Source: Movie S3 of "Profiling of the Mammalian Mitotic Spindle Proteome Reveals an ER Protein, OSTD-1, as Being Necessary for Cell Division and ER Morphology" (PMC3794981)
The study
The authors took proteins found in isolated mitotic spindles of hamster (CHO) cells, identified the C. elegans orthologs, and used feeding RNAi to test what they do in early embryos. One gene followed up is ostd-1, the ortholog of RPN2/Ribophorin II, a transmembrane endoplasmic reticulum protein of the OST complex, which is important for N-linked glycosylation.

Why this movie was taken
It is one of the examples of ostd-1 RNAi embryos filmed for comparison with a control. The mother was fed RNAi bacteria for 48 h; the embryo was dissected in Shelton's Growth Media and mounted on a 2% agar pad. Green is GFP-PH(PLC1delta1), marking the plasma membrane; red is mCherry-HIS-58, marking chromatin. Single panel, cropped, spinning disk confocal, one image every 10 s. The frames carry no clock, scale bar or axis label; anterior is probably left, by convention.

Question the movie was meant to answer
When OSTD-1 is depleted, how do the plasma membrane and the chromatin behave in the early embryo, where and when does the membrane change shape, and how does division proceed?

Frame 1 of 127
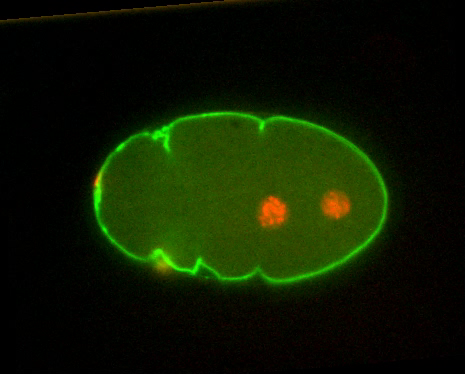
This is a one-cell *C. elegans* embryo in prophase of its first mitosis, with its two pronuclei coming together while the cortex contracts. mCherry-histone shows two separate pronuclei in the posterior half. The one nearer the middle is probably the oocyte pronucleus, which microtubules from the sperm centrosomes normally draw posteriorly. Its chromatin is already clumped into thread-like masses, so chromosomes are condensing before the pronuclei meet. Histone-positive spots at the opposite pole and the nearby flank are probably polar bodies, supporting anterior to the left.

In normal zygotes, the sperm centrosomes locally relax the actomyosin cortex. Cortical flow then carries myosin and anterior PAR proteins forward, leaving a smooth posterior, a ruffled anterior and a transient pseudocleavage furrow, which later regresses. Here, GFP-PH outlines a smooth posterior membrane, paired notches near mid-embryo that fit pseudocleavage, and deeper, folded ingressions on both flanks of the anterior, with another notch on one side.

OSTD-1 works in the ER, helping to attach N-glycans to new proteins, so any effect on the membrane is probably indirect, through glycoproteins or ER function. The test is whether these folds relax, persist or deepen, and whether the spindle and cytokinetic furrow still form. One frame cannot show which folds are abnormal.

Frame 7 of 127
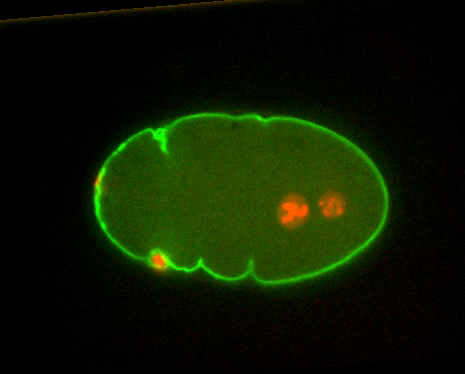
The pronuclei keep converging with their envelopes still intact. Over this minute the presumed oocyte pronucleus moves about 7% of the embryo's length toward the posterior, while its partner shifts only slightly forward. This fits dynein pulling the oocyte pronucleus along sperm-aster microtubules, although neither is labelled. Its chromatin gathers into fewer, thicker masses within a rounded haze of histone, so condensation is advancing before nuclear envelope breakdown.

The cortex is relaxing unevenly. The pseudocleavage notch on one flank flattens to a shallow dent, mostly in the first half of the interval, while its partner narrows, deepens and shifts slightly anteriorly. Contractility there is probably still being redistributed rather than simply switched off. The anterior fold on the flattening flank persists as a compact tangle of membrane.

On the other flank, chromatin sharpens inside a membrane-ringed body, supporting a polar body; the anterior ingression noted there is therefore probably membrane indented around it, not a separate contractile fold.

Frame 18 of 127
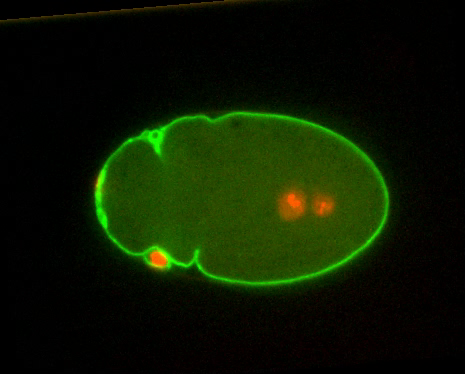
The pronuclei have almost met and are starting to move forward together as pseudocleavage ends. The oocyte pronucleus drifts slightly farther back, then reverses, while its partner advances mainly late in this 110 s interval. This probably marks the start of centration, normally driven by dynein pulling on centrosomal microtubules. Both still hold a rounded histone haze around condensed chromatin, so the envelopes are probably intact; the smaller bright masses may partly reflect chromosomes leaving the focal plane.

The remaining mid-embryo ingression shrinks and vanishes, supporting its identity as pseudocleavage. Contractility has not ended everywhere: the next notch anterior persists and lengthens slightly, while a new shallow dent forms on the opposite flank, roughly facing it. Anterior-enriched actomyosin probably sustains this shape.

The anterior tangle also persists, now with a small membrane loop, and GFP-PH thickens at the anterior pole, consistent with folded or gathered membrane there. In the study's control embryo the paired notches flatten together and the anterior keeps only fine ruffles, so this persistence is unusual, although one control cannot tie it to OSTD-1 loss.

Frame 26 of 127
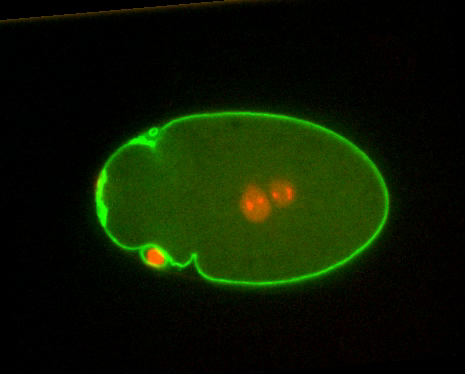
The two pronuclei centre together and come into contact. Over 80 s, both move forward by about 12–14% of embryo length, slowly at first and then steadily, bringing the pair close to mid-embryo. Late in the interval the gap between them closes and the line joining them tilts by about 20° from the long axis. This is probably the start of the rotation that, in normal zygotes, aligns the centrosomes along that axis, driven by dynein pulling on astral microtubules. Each pronucleus keeps a rounded histone haze around condensed clumps, so the envelopes are probably still intact.

The cortex relaxes further: the new shallow dent opposite the notch disappears, so it was transient, while the notch shortens slightly but persists. The anterior tangle loses its inward spike, flattening into a membrane shelf with the loop left at the surface. Membrane there, and at the thickened anterior pole, remains gathered after contractility has eased, perhaps held by adhesion or surplus membrane. OSTD-1's role is still unresolved.

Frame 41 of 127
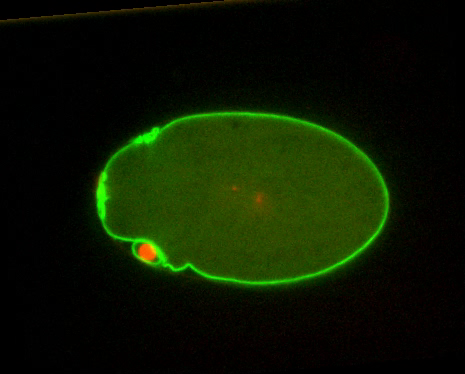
The zygote enters mitosis: both pronuclear envelopes become leaky as the joined pair completes its rotation. The line joining the pronuclei swings from about 20° to about 90° from the long axis by frame 36; centrosomes usually sit across that junction, so the spindle axis is probably then nearly anterior–posterior. The sperm pronucleus fades first, losing its histone haze around a compact chromatin rod, and its partner follows over the next minute. Free histone escaping through opened envelopes explains this best, although focus could exaggerate the apparent asynchrony.

The sperm chromatin then keeps moving, slipping about 6% of embryo length forward past its partner as it fades. With the envelopes open, this probably shows chromosomes being gathered toward one plate or the pair rocking, and no longer reports the centrosome axis. By the end, only two faint chromatin spots remain near mid-embryo. Most chromosomes probably lie outside the optical plane, so neither a metaphase plate nor a congression defect can be judged.

The cortex keeps relaxing: the anterior notch shrinks to a low kink, mostly early on, and no cytokinetic furrow has formed. The opposite fold draws flush with the surface, its loop collapsing into a compact clump. That clump and the thickened anterior-pole membrane outlast the contraction, favouring gathered or adherent membrane.

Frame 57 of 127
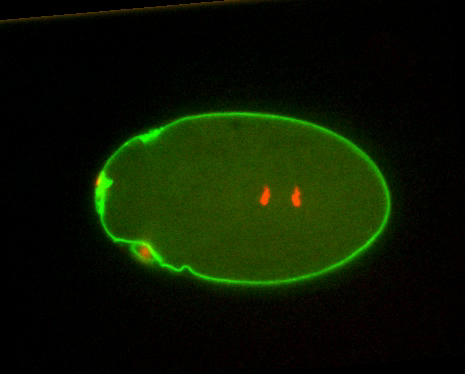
The zygote pulls its chromosomes toward the posterior and enters anaphase. A faint chromatin smear lies near mid-embryo until about frame 47, then moves posteriorly from 52% to 62% of embryo length in 40 s, as expected if the forming spindle is displaced by stronger posterior cortical pulling. At frame 52 the focal plane shifts, changing the polar bodies too, and reveals a compact metaphase plate standing across the long axis at about 68%. Congression itself was not seen. The plate's orientation supports completed rotation. Its position lies farther back than in the study's control embryo, whose plate splits at about 55%.

Sister chromatids part cleanly between frames 52 and 54 and separate to about 11% of embryo length by frame 57, without visible bridges. The anterior set does nearly all the moving, while the posterior set drifts slightly forward. The spindle is therefore probably elongating while shifting back toward centre.

OSTD-1 depletion has not blocked segregation here. No cytokinetic furrow has begun, and the anterior kink and membrane clumps persist. The new inward spike at the anterior pole may reflect the focal shift.

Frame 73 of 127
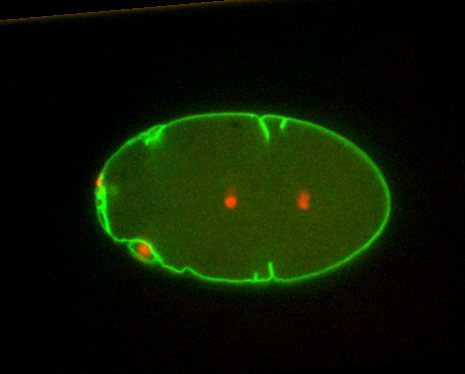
The zygote begins cytokinesis at the spindle midzone as anaphase B continues. Sister chromatid sets separate from about 11% to 25% of embryo length, fastest in the first 30 s. The anterior set again does most of the moving; the posterior set shifts slightly back only near the end, so the spindle is still elongating. Both sets become more compact, without visible bridges.

The membrane wrinkles on both flanks by frame 68, then buckles into several small folds. By frame 73 one fold per side dominates, reaching 10–15% of embryo width inward, midway between the chromatin sets; smaller neighbours remain beside it. Midzone centralspindlin and astral microtubules normally focus RhoA and actomyosin here, so the furrow is probably winning out over a broader contractile band. The furrow's posterior offset predicts a larger anterior daughter.

The anterior tangle reopens into loops. The polar spike becomes a loop, then a faint patch, possibly membrane leaving the plane or detaching. The study's control embryo starts its furrow as a single fold on each flank, so the extra folds may be a depletion effect, but one control cannot settle it.

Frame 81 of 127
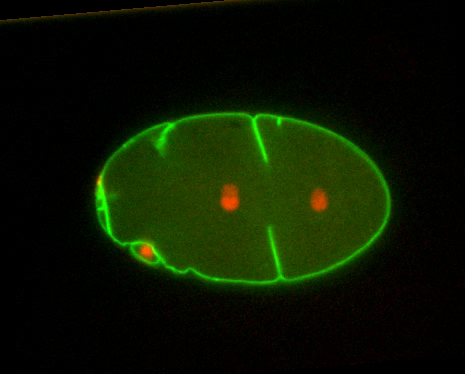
The zygote is in mid-cytokinesis: its two-sided furrow cuts inward while the daughter nuclei start to re-form. The gap between furrow tips falls from about 73% to 38% of embryo width in 80 s, at a nearly constant rate, as expected of a working actomyosin ring. The flank with the polar body ingresses more, so the two sides catch up. The furrow outcompetes its neighbours: the fold on that flank leans toward the furrow and is gone by frame 78, its membrane probably drawn into the furrow or flattened, while the opposite one only shortens.

The anterior chromatin set now stays put and the posterior set drifts back, widening their separation to about 30% of embryo length. Both sets enlarge as their histone signal spreads, fitting decondensation and probably envelope reassembly. The anterior one looks two-lobed, which may be focus or incomplete merging of chromosome groups.

The anterior tangle draws into one longer inward fold and shifts posteriorly, perhaps pulled by cortical flow toward the furrow.

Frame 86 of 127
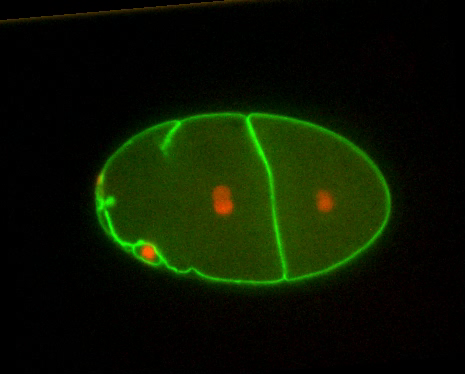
The zygote closes its furrow, separating a larger anterior AB cell from a smaller posterior P1 cell, so OSTD-1 depletion has not blocked furrow ingression here. The gap shrinks steadily to about 20% of embryo width by frame 84, then fills over the next 10–20 s; faint membrane already bridges it beforehand. The ring probably closed off-centre, its last opening leaving the focal plane. GFP-PH is continuous by frame 86, about 60% of the way to the posterior pole, but abscission cannot be judged.

The daughter nuclei move apart, reaching about 35% of embryo length. The anterior one becomes two rounded, touching lobes, making focus alone less likely. Parental chromosome sets may be reassembling separately, as in other embryos with persistent envelope between pronuclei (PMC7544505), or the nucleus may be curved around its centrosome.

The small fold behind the furrow vanishes by frame 83, while the long anterior fold persists and creeps posteriorly. Polar membrane thickens into an inward knob, so the earlier patch probably had not detached. Between the pole and the polar body, GFP-PH now resolves into an inner and an outer membrane with a narrow pocket between them, so AB's surface is probably drawing away from the material outside it.

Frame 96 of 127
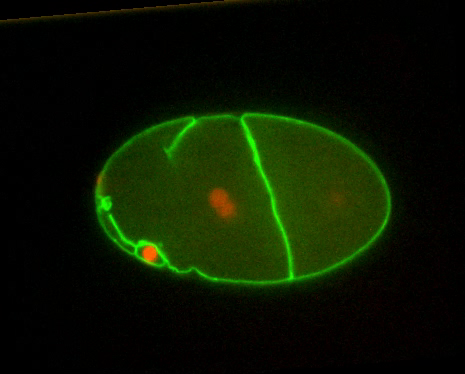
The embryo settles into its two-cell stage with the AB–P1 boundary intact, so the furrow has not regressed. The boundary tilts about 5° more, its two ends sliding in opposite directions, which suggests that cortical tension or cell packing is still adjusting.

AB's two nuclear lobes stay distinct while their histone signal dims and spreads, fitting continued decondensation. The line joining them rotates by about 30°, probably as microtubules and centrosomes move the nucleus. Persistent lobes strengthen the case for separately enclosed parental chromosome sets, although one indented nucleus remains possible. P1's nucleus drifts posteriorly and almost disappears, while AB's nucleus and the polar body remain visible, so it probably left the focal plane.

The anterior fold lengthens by roughly a third and keeps a hooked tip. Its base creeps posteriorly, narrowing its distance from the boundary from about 24% to 16% of embryo length, while its tip moves little. AB's cortex is probably flowing or contracting toward the boundary, dragging the fold's base. The fold thus outlasts the first division. The study's control embryo shows no such fold in its AB cell, so it is unusual, but one control cannot prove that OSTD-1 loss caused it.

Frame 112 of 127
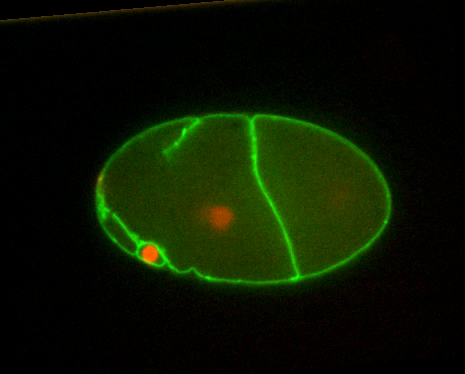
The embryo remains in two-cell interphase, with AB and P1 still adjusting to each other. Both ends of the AB–P1 boundary slide posteriorly by 2–3% of embryo length while its middle shifts slightly forward, mainly by frame 104. P1 therefore bulges gently into AB, probably because pressure and cortical tension are rebalancing between unequal cells.

AB's two nuclear lobes dim, then the posterior one brightens and enlarges from frame 104 while the anterior one remains as a faint haze. The paired chromatin masses have more likely tilted through the focal plane than fused, so twin nuclei remain possible. No new chromosome condensation is apparent.

The long anterior fold extends slightly and becomes wavy and beaded by frame 112, suggesting slack or buckling membrane. Its base moves posteriorly with the nearby boundary end, so their gap no longer narrows; this fits shared cortical movement better than continuing convergence. The polar knob flattens against the surface. The fold has no counterpart in the control two-cell embryo, although its cause is not shown here.

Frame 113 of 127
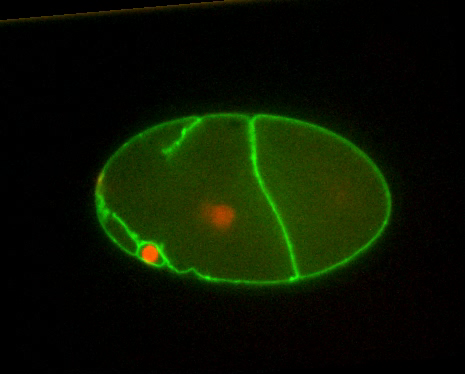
The embryo stays in two-cell interphase, with no clear change over these 10 s. AB's chromatin remains one rounded mass with a faint neighbour on its anterior side. That neighbour is slightly easier to see, which fits the paired masses tilting through the focal plane better than fusion. Neither cell shows chromosome condensation, so there is no sign yet of the next mitosis; P1's nucleus is too faint to judge closely.

The long anterior fold keeps its length, beading and blunt tip, and the AB–P1 boundary keeps its bend, so cortical tension is probably near balance on this timescale. Between the anterior pole and the polar body, GFP-PH still outlines a narrow pocket with an inner and an outer membrane. AB's surface has probably drawn inward there, leaving polar-body or other extra membrane against the eggshell. The control two-cell embryo has no such pocket: its polar bodies sit on a smooth surface or in a clear gap outside it.

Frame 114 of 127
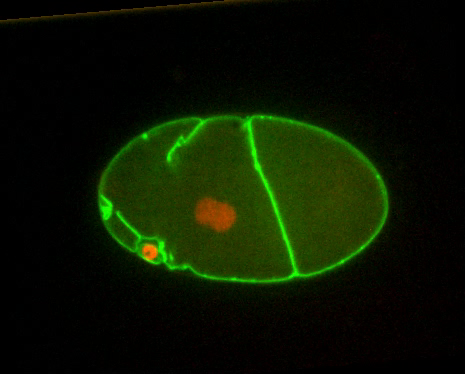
The embryo remains in two-cell interphase. Polar body, nucleus, folds and cell outline all change together within 10 s, so the focal plane has probably shifted and these differences are mostly depth, not movement.

The new plane shows AB's two nuclear lobes at equal brightness, joined broadly with a notch on each side. This confirms that the anterior lobe had dimmed through focus and that the lobes have not rounded into one nucleus. No dark gap separates them, so paired parental nuclei pressed together and one indented nucleus both remain possible. Their histone is even and diffuse, with no chromosome condensation.

The long anterior fold appears here too, with a kinked side loop and a bent tip, so it is probably a crumpled sheet extending in depth. The polar knob resolves into a small membrane-bound pocket, supporting folded or extra membrane. The AB–P1 boundary looks straighter, so P1's bulge, noted earlier, may be confined to part of the interface.

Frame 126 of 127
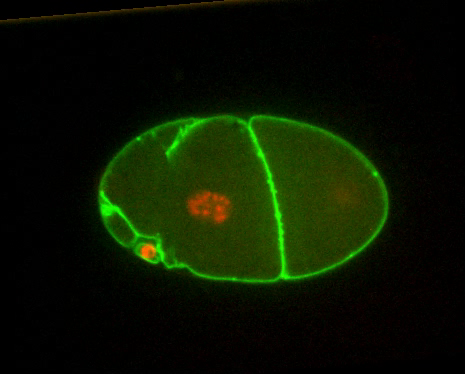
AB enters prophase of the second division. Its histone signal is still even at frame 118, turns granular by frame 120 and resolves into separate clumps by frame 126, as chromosomes compact inside a nucleus whose outline persists. Both nuclear lobes condense together, so any separate parental compartments share the same cell-cycle timing. P1's nucleus returns only as a faint, probably out-of-focus haze, so the delay P1 normally shows behind AB cannot be judged.

The AB–P1 boundary now bows into P1, reversing the earlier bulge. Its end on the polar-body flank slides anteriorly by about 4% of embryo length, fastest after frame 122, while the opposite end stays nearly fixed. AB's cortical tension and pressure are probably rising as it prepares for mitosis; the control embryo's AB bows into P1 in the same way as its chromosomes condense, so this part looks normal.

The long anterior fold persists, its side loop flattening against it. GFP-PH now encloses the anterior pocket completely, strengthening the case for a membrane-bound compartment. OSTD-1 depletion has not prevented re-entry into mitosis here.

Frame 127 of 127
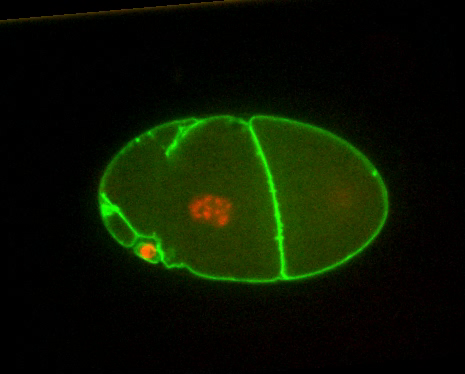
AB remains in prophase as the movie ends. Its condensed chromatin still lies in separate clumps within a two-lobed outline, over a faint histone haze, so the nuclear envelope is probably intact. The nucleus shifts about 1% of embryo length toward the polar-body flank while the polar body stays still, perhaps nudged by growing centrosomal microtubules. The clumps look rearranged, but they are probably different chromosomes coming into focus. P1's chromatin is still too faint to stage.

The AB–P1 boundary keeps its bow into P1, and the anterior pocket and long fold persist, so the membrane is near balance over these 10 s.

In this OSTD-1-depleted embryo, chromosomes segregated without visible bridges and the furrow held, while folded anterior membrane outlasted pseudocleavage and cytokinesis. The control embryo had neither the lasting folds nor a two-lobed AB nucleus, and its metaphase plate lay nearer mid-embryo. The machinery of the first division therefore worked here, but membrane organisation, spindle position and nuclear re-formation all look altered. Single embryos can suggest that OSTD-1 loss is responsible but cannot prove it.

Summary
This *C. elegans* zygote turned two pronuclei into two unequal cells and began the next mitosis within 21 min (frame 1 = 0 min). At the start, the pronuclei were converging with condensing chromosomes while the cortex formed pseudocleavage notches and deeper anterior folds. The pronuclei then centred and rotated, probably pulled by dynein along microtubules, and the mid-embryo notches disappeared (by about 3 min). Both pronuclei lost their histone haze by about 6 min, fitting envelope opening. The chromatin then shifted posteriorly from 52% to 68% of embryo length (7:40–8:30), where a metaphase plate was visible; chromatids separated by 8:50 without visible bridges. Membrane buckled at the midzone by 11:10; one furrow outcompeted its neighbours, as expected when RhoA and actomyosin become focused there, and closed by about 14 min, leaving a large AB and a smaller P1. AB's nucleus re-formed with two lobes and entered prophase between about 19:50 and 20:50. The anterior membrane relaxed into a clump before anaphase, was drawn out as a long fold during cytokinesis, and persisted to the end.

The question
The movie largely answers it for one embryo. The membrane forms deep anterior folds and mid-embryo notches during pronuclear migration (frame 1). The notches vanish, but gathered membrane remains on an anterior flank and at the anterior pole (frame 41). Several folds accompany furrowing (frames 68–73), and a long anterior fold reaches into AB during cytokinesis and outlasts it (frames 81–127). Chromatin segregates without visible bridges (frames 52–57); congression was out of focus. The furrow completes and holds (frames 86–127), although abscission cannot be judged. The control (Movie S1) has one pair of pseudocleavage notches that flatten together, a smooth anterior afterwards, a single furrow fold per flank, a plate at about 55% and round single nuclei. Its furrow took about 11 frames from first dent to closure, against 19 here. The other depleted embryo (Movie S2) also has clumped anterior membrane, a posterior plate (78%) and paired P1 nuclei, but its furrow regresses. Anterior membrane, spindle position and nuclear re-formation are therefore probably affected by OSTD-1 loss, with variable cytokinesis. In other work most embryos lacking the partner subunit RIBO-1 also completed the first division and failed more often later (PMC3653792). More embryos are needed.

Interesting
1. The anterior fold nearly flattens by frame 41, re-extends by frame 81, and its base then moves posteriorly by about 10% of embryo length by frame 113. A second contractile phase may pull out stored or adherent membrane. The movement is fairly certain, the cause is not. ER aggregates appear at the anterior of another depleted embryo (Movie S9), so ER and surface may be disturbed together. Film NMY-2, an ER marker and GFP-PH in z-stacks, with controls.

2. AB's nucleus stays two-lobed from frame 81 into prophase. Parental chromosome sets may be separately enclosed, as when the envelope between pronuclei persists (PMC7544505). Paired P1 nuclei in Movie S2 and single nuclei in the control make this more likely, but one indented nucleus would look similar here. Image a lamin or inner-envelope marker, with differently labelled parental chromatin.

3. A membrane-bound pocket without visible histone opens between the anterior pole and the polar body during late cytokinesis (about frames 82–88), widens and is closed by the end. The outer histone spot at the pole also touches the plasma membrane, whereas in the control it lies about 8% of embryo length outside. The fluid-filled matrix that normally separates the first polar body from the embryo (PMC5603424) may therefore be missing, pressing polar bodies and membrane into the anterior cell. OST-depleted embryos are osmotically sensitive, probably through poor secretion of eggshell material (PMC3653792). The lost gap is fairly certain, its cause a guess. Use labelled eggshell layers, z-stacks and a dye-permeability test.

